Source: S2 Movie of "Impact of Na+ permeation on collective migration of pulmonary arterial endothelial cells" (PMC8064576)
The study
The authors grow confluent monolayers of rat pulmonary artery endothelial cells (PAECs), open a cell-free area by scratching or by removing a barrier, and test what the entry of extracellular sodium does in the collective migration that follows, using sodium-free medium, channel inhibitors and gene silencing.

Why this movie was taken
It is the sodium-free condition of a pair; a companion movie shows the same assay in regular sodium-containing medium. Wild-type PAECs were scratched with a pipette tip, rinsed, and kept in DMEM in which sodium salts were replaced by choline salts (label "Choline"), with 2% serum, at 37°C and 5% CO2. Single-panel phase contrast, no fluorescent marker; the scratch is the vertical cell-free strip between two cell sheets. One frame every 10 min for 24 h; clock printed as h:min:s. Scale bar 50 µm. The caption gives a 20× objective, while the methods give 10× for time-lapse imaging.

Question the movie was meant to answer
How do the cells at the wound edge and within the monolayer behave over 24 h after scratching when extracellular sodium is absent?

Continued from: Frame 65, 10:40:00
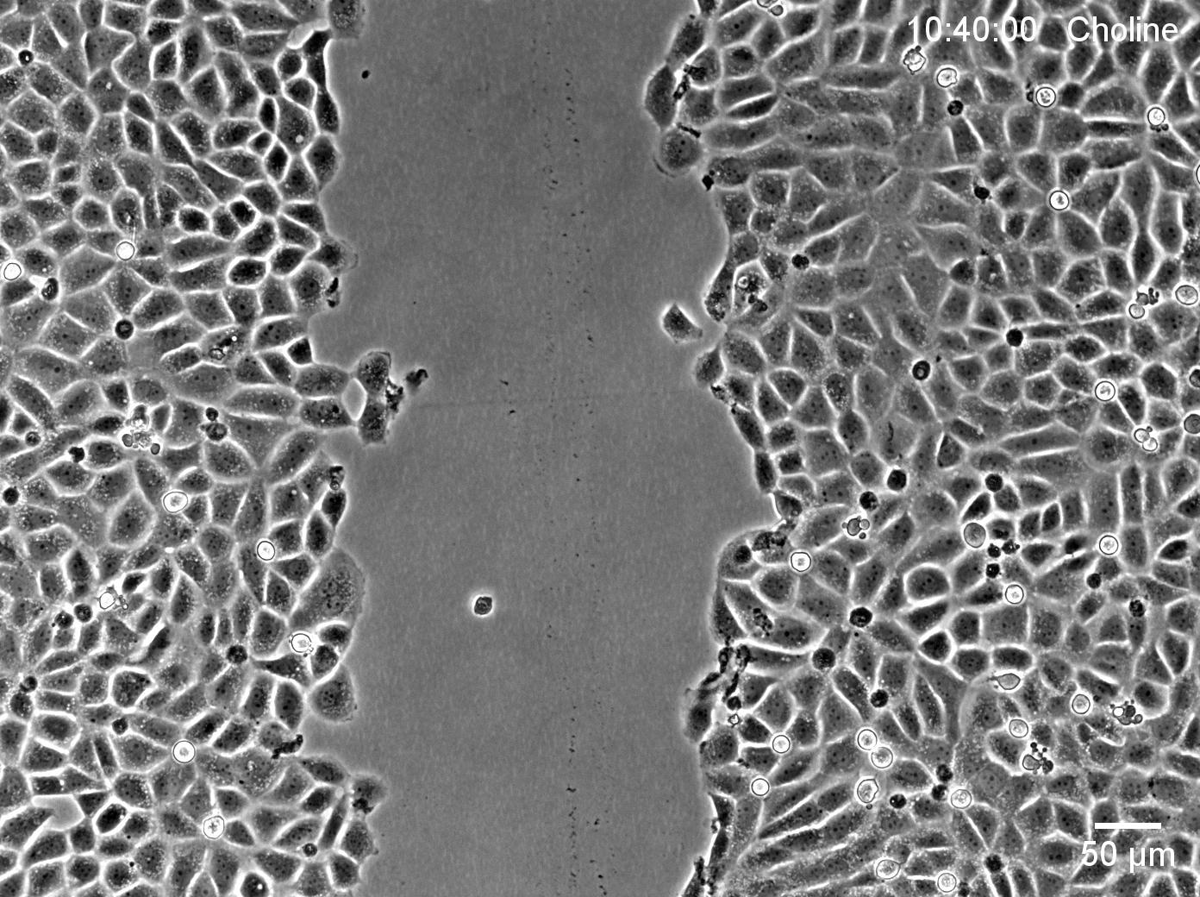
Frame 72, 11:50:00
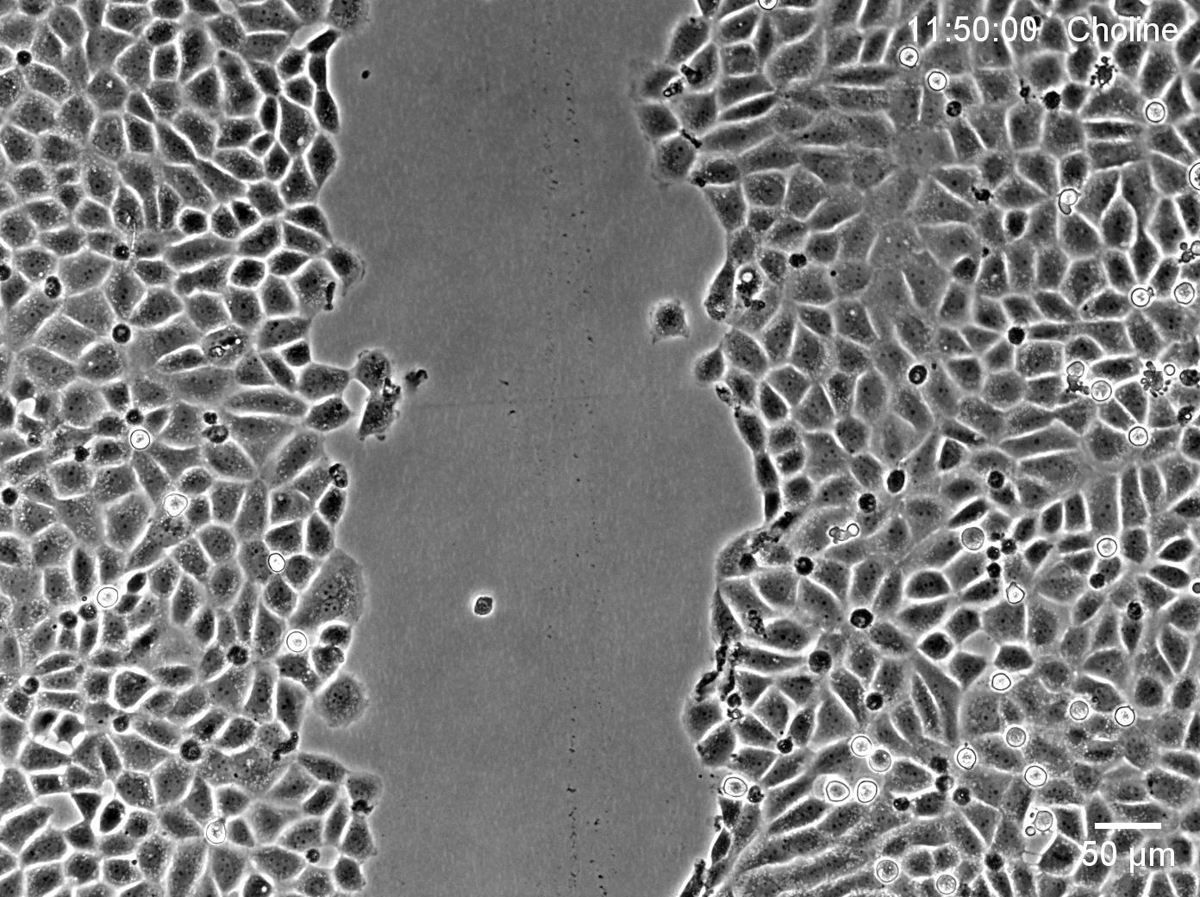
The endothelial sheets have reached a near-steady pace of loss: about 35–40 cells are still blebbing or ballooned because new deaths keep replacing cells that collapse. One sphere behind the margin crumples at 10:50 and is a dark remnant by 11:00, whereas several blebbing cells take roughly 20–40 min to become smooth spheres. The abrupt end again fits membrane rupture after gradual swelling. Near the lower margin, an elongated cell darkens at 10:50, blebs by 11:00 and is round by 11:30. The pale space it leaves largely fills by 11:50, so survivors can still reseal small losses.

One opening has a different origin: in the opposite sheet a cell rounds up dark within a bright cleft by about 11:00 and by 11:50 has become two daughters. Division therefore continues while death is near its peak.

At the wound, a few margin cells flatten and gain about 10–15 µm late in the interval. The isolated cell in front of the opposing recess rounds up, then respreads with a spiky fringe by 11:50, so its retraction was reversible. Adhesion and actin-based protrusion therefore persist, probably in cycles with contraction, but most of both margins still hold position.

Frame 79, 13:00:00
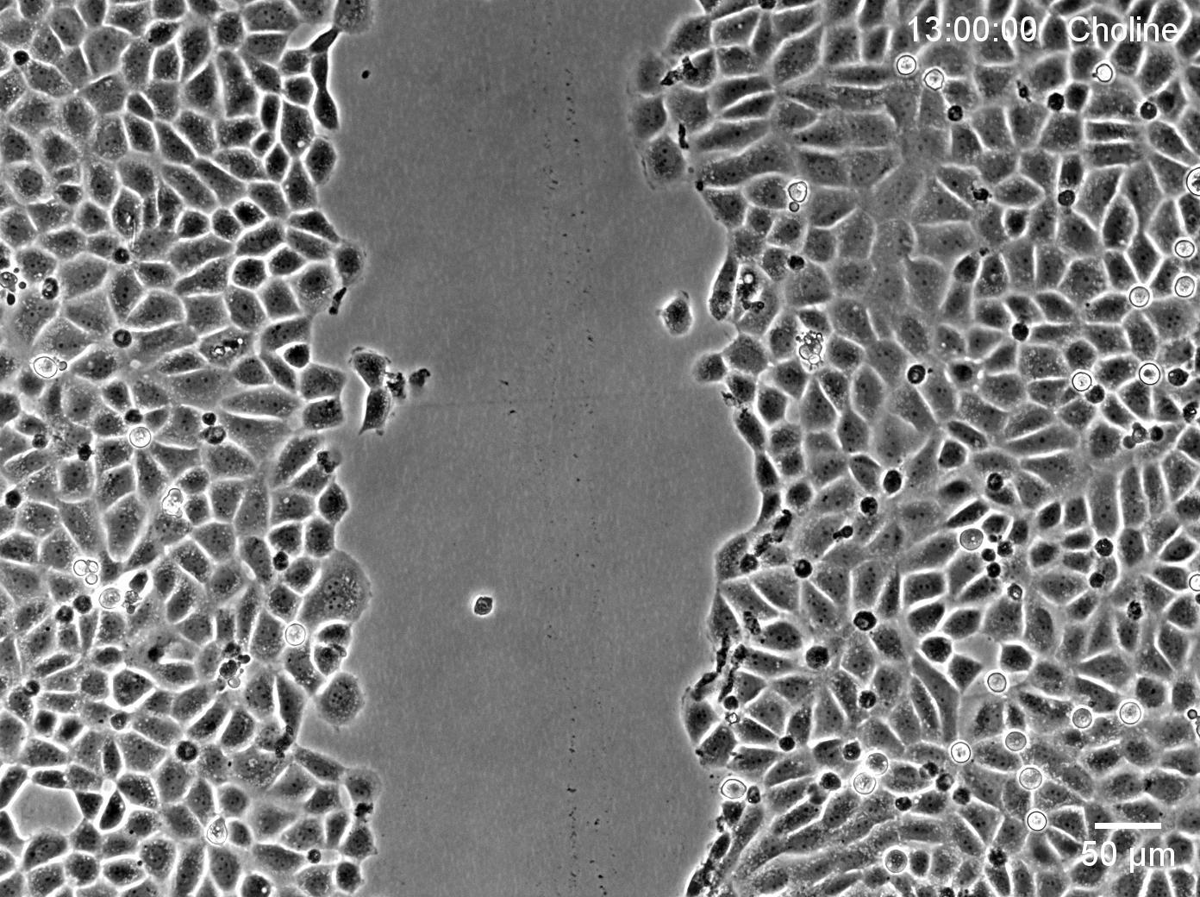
The endothelial sheets now carry somewhat fewer swollen cells, about 30–35, because collapse has slightly outpaced new swelling; cumulative loss still rises. Two ballooned cells behind one margin become dark remnants by 12:00 and 12:20. Another, round at 12:20, is crumpled by 12:40 and dark by 13:00, so the terminal phase is not always abrupt. New deaths continue: two cells near that margin begin blebbing around 12:40, one nearly spherical by 13:00.

In the opposite sheet, a pale pocket widens around 12:20 into a bare opening about 50 µm across and is still open at 13:00. Earlier openings closed faster, so neighbours there are probably contracting or losing contacts faster than survivors can spread.

Most of both wound margins stay in place. The exception is the projecting stretch, which gains another 5 µm or so and whose front now averages about 50 µm ahead of the original cut, so a small cohort does hold its ground. The isolated cell in front of the recess retracts its fringe again, and the pair off the other margin narrows into a contracted, spindly form. Protrusion without lasting traction fits weak adhesion, excess contraction or low energy supply, and these cells lack the neighbours that the advancing cohort keeps.

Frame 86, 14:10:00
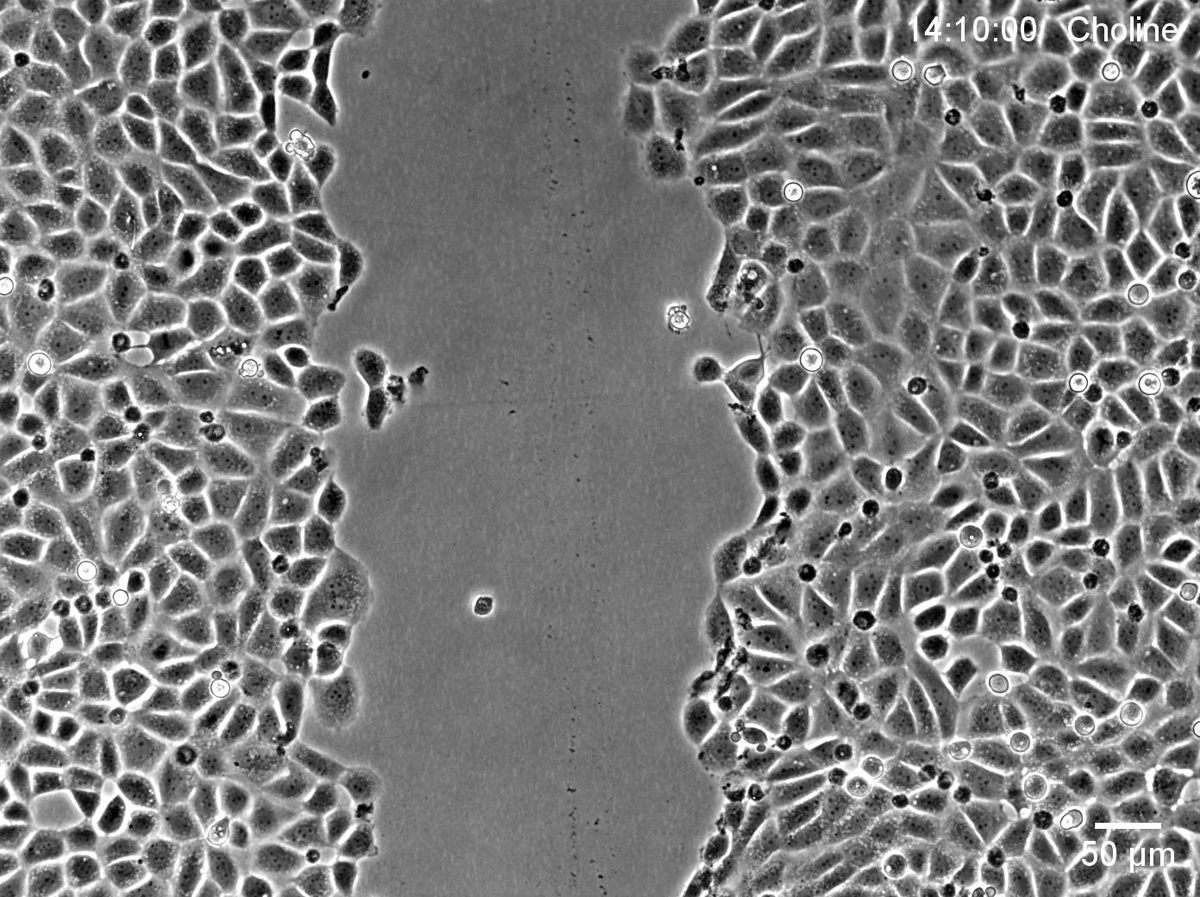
The endothelial sheets are still losing cells at a near-steady pace, with about 30–35 blebbing or swollen as collapse again balances new deaths. The isolated cell in front of the recess, which had cycled between spreading and retraction, now dies: it is still compact at 13:40, blebs by 13:50 and is a blebbing ball at 14:10. Losing neighbours and adhesion may have sensitised it (anoikis), but cells embedded in the sheet die by the same route. One near the opposite margin blebs at 13:20 and rounds up over about 40 min, while a nearby sphere collapses within 10 min.

Not every rounding cell is dying. Deep in one sheet, a dark cell rounds up within bright clefts by 14:10 without blebbing, probably to enter mitosis.

Behind the recess, a margin cell is drawn into a thin, angular shape with fine strands to its surroundings, suggesting that contraction is pulling junctions apart. The large opening in the opposite sheet narrows but persists, so survivors still repair, only slowly. Apart from the slowly creeping projection, neither margin advances, probably because survivors are too contracted or depleted to pull forward together.

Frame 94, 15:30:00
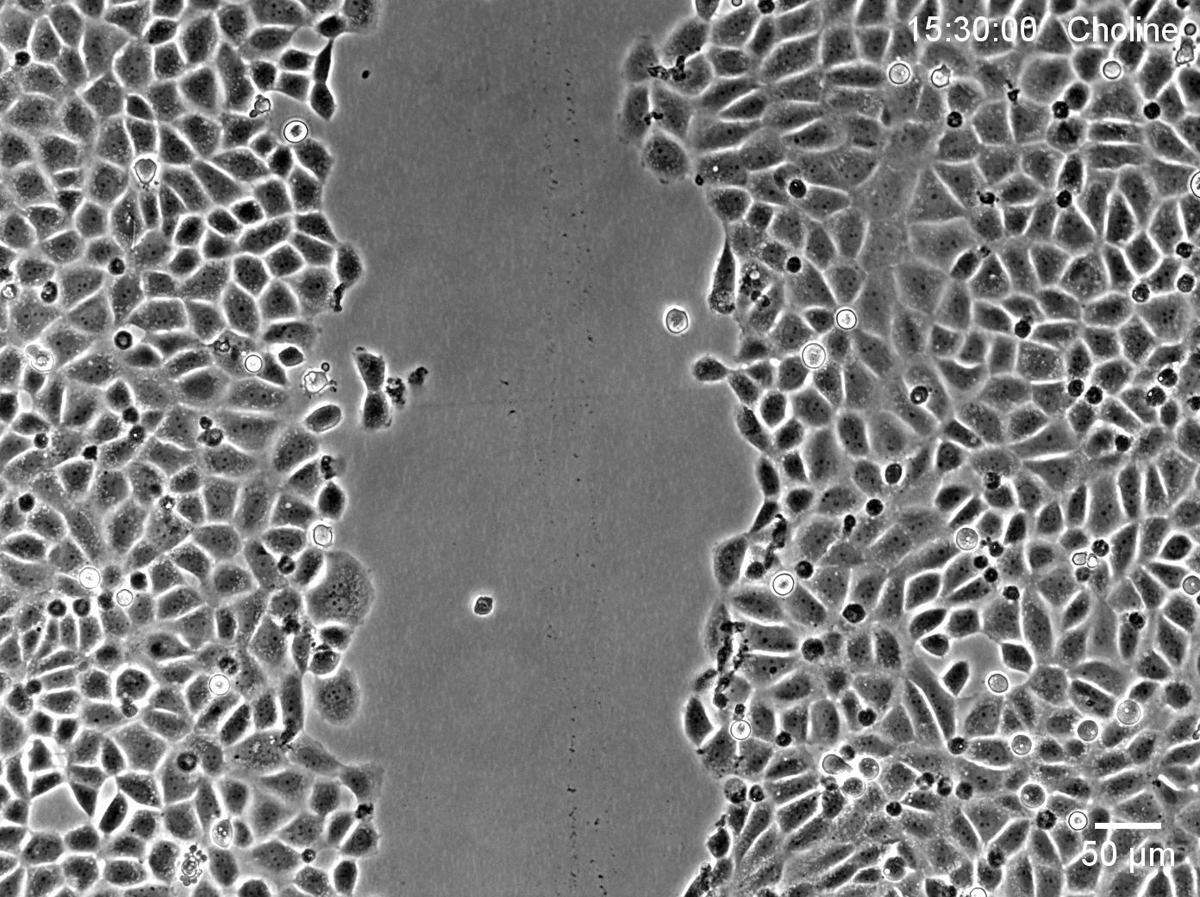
The endothelial sheets still lose cells at about the same rate, with roughly 35 blebbing or swollen. In one sheet, two widely separated cells start blebbing by 14:40 and are smooth spheres by 15:20, much like the isolated cell in front of the recess, now also a smooth sphere. Death thus follows a similar timetable with or without neighbours, suggesting a cell-intrinsic programme, though the trigger may be shared. Two older spheres deeper in that sheet collapse to dark remnants by 14:40 and 15:00. The dark cell that had rounded within bright clefts at 14:10 instead splits by 14:50, and its two daughters are clearly apart at 15:10, so it was in mitosis.

Repair is uneven. The thin, angular margin cell behind the recess is no longer stretched by the end of the interval and broader cells occupy its place, so a strained margin can still relax or be re-covered. Deeper in that sheet, however, another opening persists and widens slightly as its bordering cells stay narrow and contracted.

On the opposite margin, two cells bleb from about 14:40–14:50, leaving the edge locally thinned. The wound therefore stays open partly because margin cells are being lost, as well as failing to migrate.

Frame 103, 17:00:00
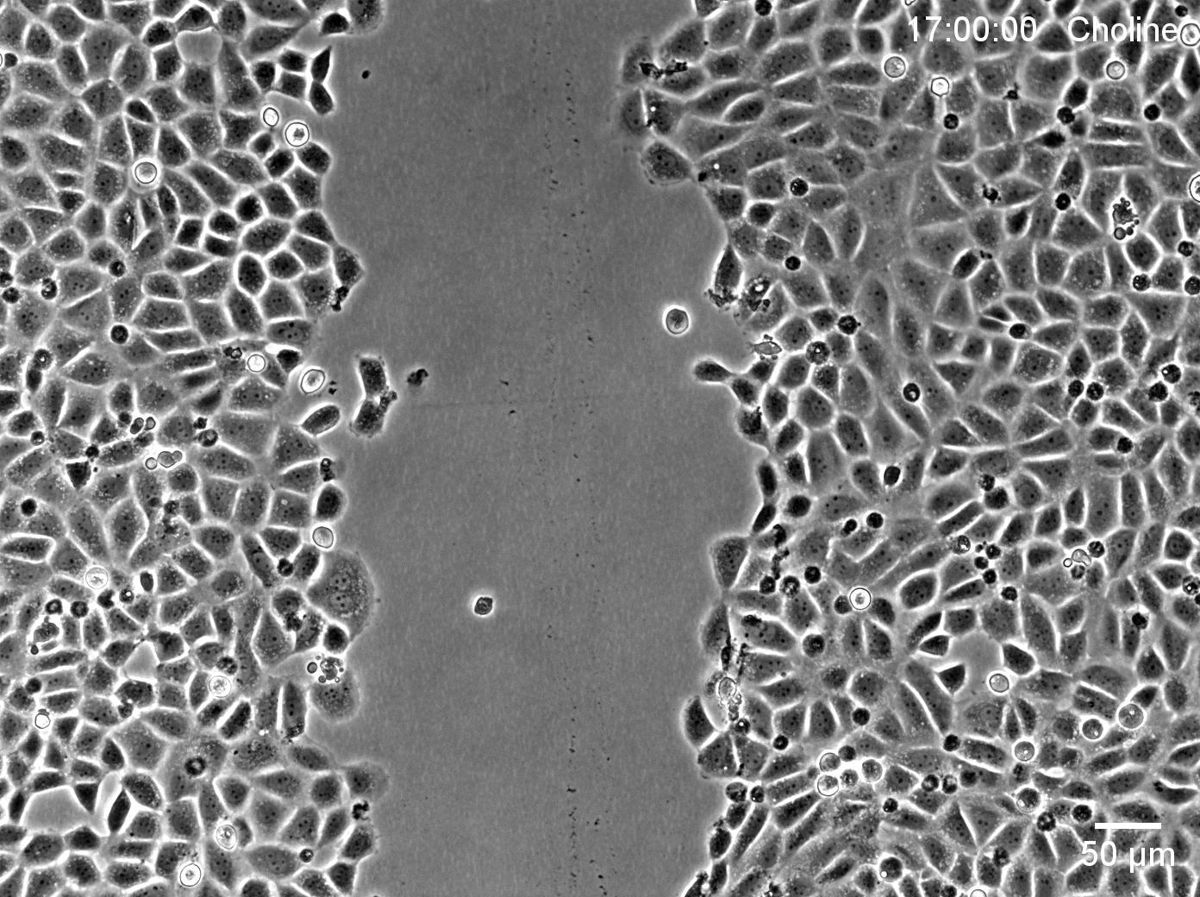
The endothelial sheets remain in a near-steady state of loss, with about 35 cells blebbing or swollen, while neither wound margin gains appreciable ground. Deep beside one margin, a flat, attached cell is blebbing by 16:00 and a smooth sphere by 16:40. Four nearby spheres collapse into dark remnants at different times: two by about 16:20, one by 16:00 and one, crumpled at 16:40, by 17:00. Next to the last, a new cell blebs from about 16:30. Neighbouring cells therefore seem to run their own clocks, which argues against one synchronous wave. The cell lost from the gap is still an intact sphere after 90 min, so the swollen phase varies widely.

Survivors stay closely apposed around the new sphere, leaving no obvious bare patch, but the larger openings in both sheets persist between narrow, contracted cells. Local spreading can probably cover one lost cell but not several.

New blebbing at both margins further thins the edge; a broad, well-spread margin cell beside one of them stays flat without moving forward. Adhesion alone is evidently not enough for advance.

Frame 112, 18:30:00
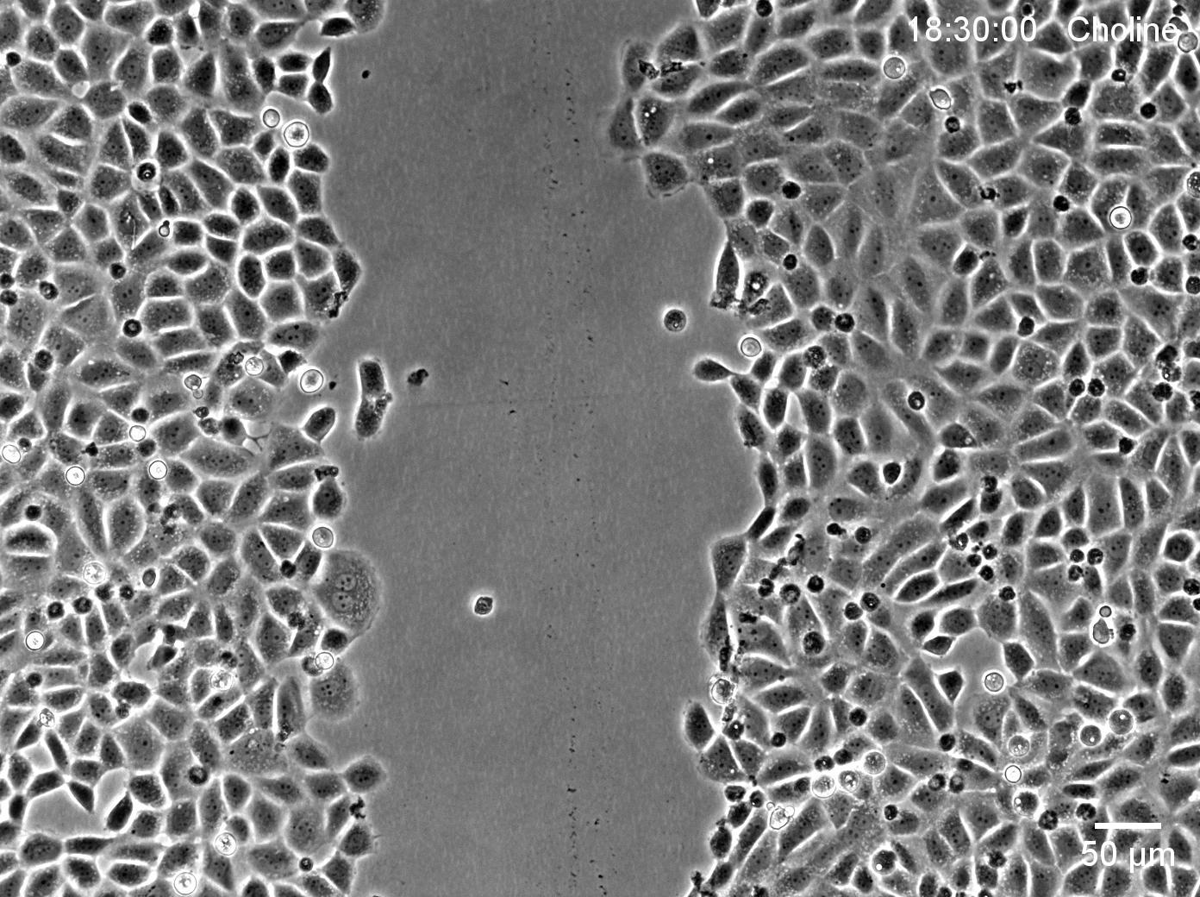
The endothelial sheets continue their near-steady loss, with about 35 cells blebbing or swollen and almost no net advance at either margin beyond about 5 µm at the projecting stretch. The cell that died in the gap now completes its course: it blebbed at 13:50, was a sphere by 15:30, and is a dark remnant by 17:20, so its swollen phase lasted nearly two hours.

Embedded cells follow the same order at different speeds. One is rounding by 17:20 and a smooth sphere by 17:40, while another near the margin still has large blebs at 18:30 after about 50 min. Elsewhere, a sphere crumples at 17:20 and is dark by 17:40. At the other extreme, the sphere in the large opening has stayed round since about 11:50, over six hours. In other cells sodium entry contributes to necrotic swelling [PMC7723978]; here choline leakage or trapped proteins may help draw in water.

Several margin cells round up, but their neighbours do not move past them. The larger openings in both sheets persist between contracted cells, suggesting that the survivors around these openings cannot spread far enough to close them.

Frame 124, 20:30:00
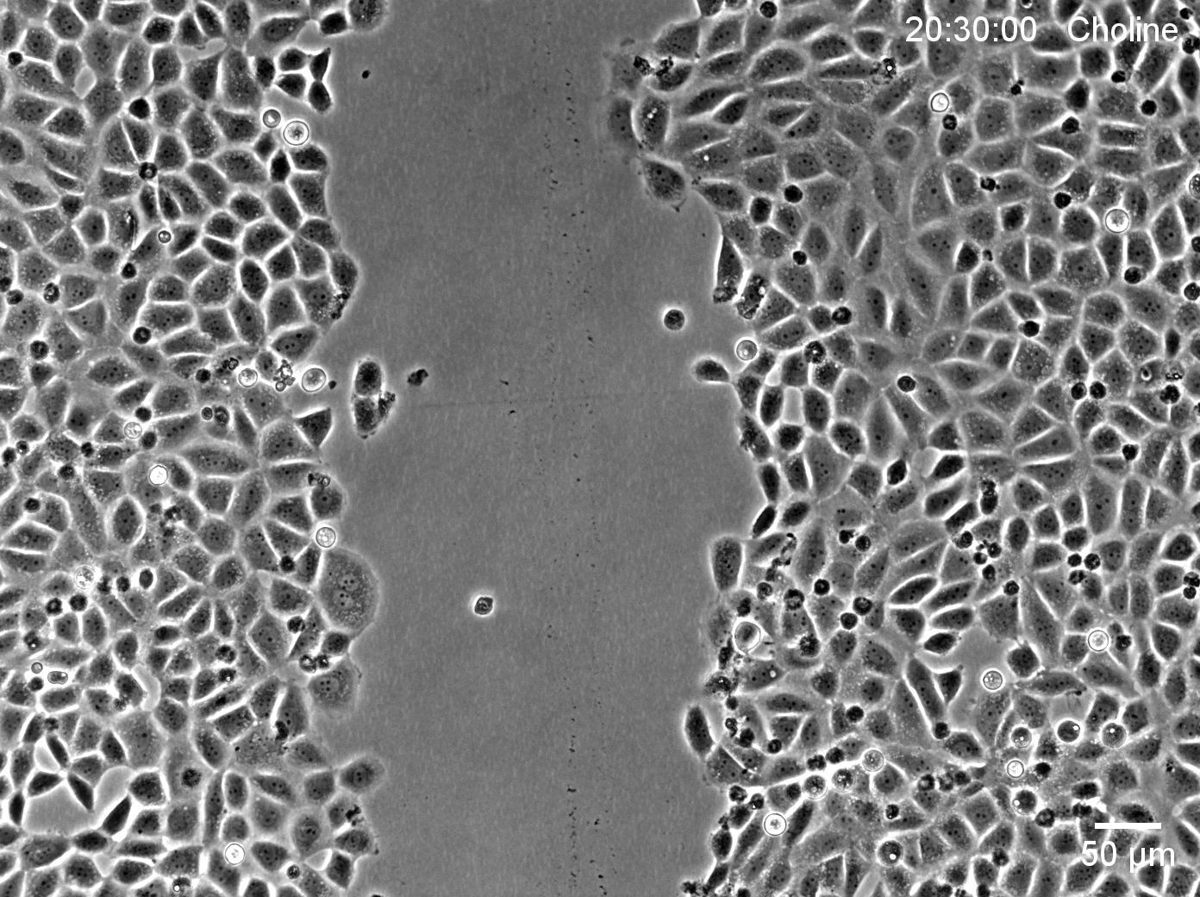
The swollen stage is now emptying faster than it refills: about 25–30 endothelial cells are blebbing or ballooned, down from roughly 35, while dark remnants accumulate. One sphere deep beside a margin collapses by about 19:30, and several in the packed row near the lower margin are dark by 20:30. New deaths continue: a cell blebbing at 18:30 is a smooth sphere by 19:10 and still intact at 20:30, and another appears as a sphere behind the edge by 19:50. Fewer entries could mean that the most vulnerable cells are already gone, but one lower count is weak evidence for recovery.

A gap about 30 µm wide opens among crowded dying cells around 18:50–19:10 and is largely resealed within about half an hour. Survivors thus still make quick local repairs, while the larger openings persist, perhaps because those are too wide or their borders too contracted.

At the wound, one broad margin cell stays spread in place and its neighbour becomes narrower. Away from the projecting stretch, which creeps forward by only a few micrometres, neither margin makes appreciable net advance, so what remains lacking is probably sustained traction and coordination.

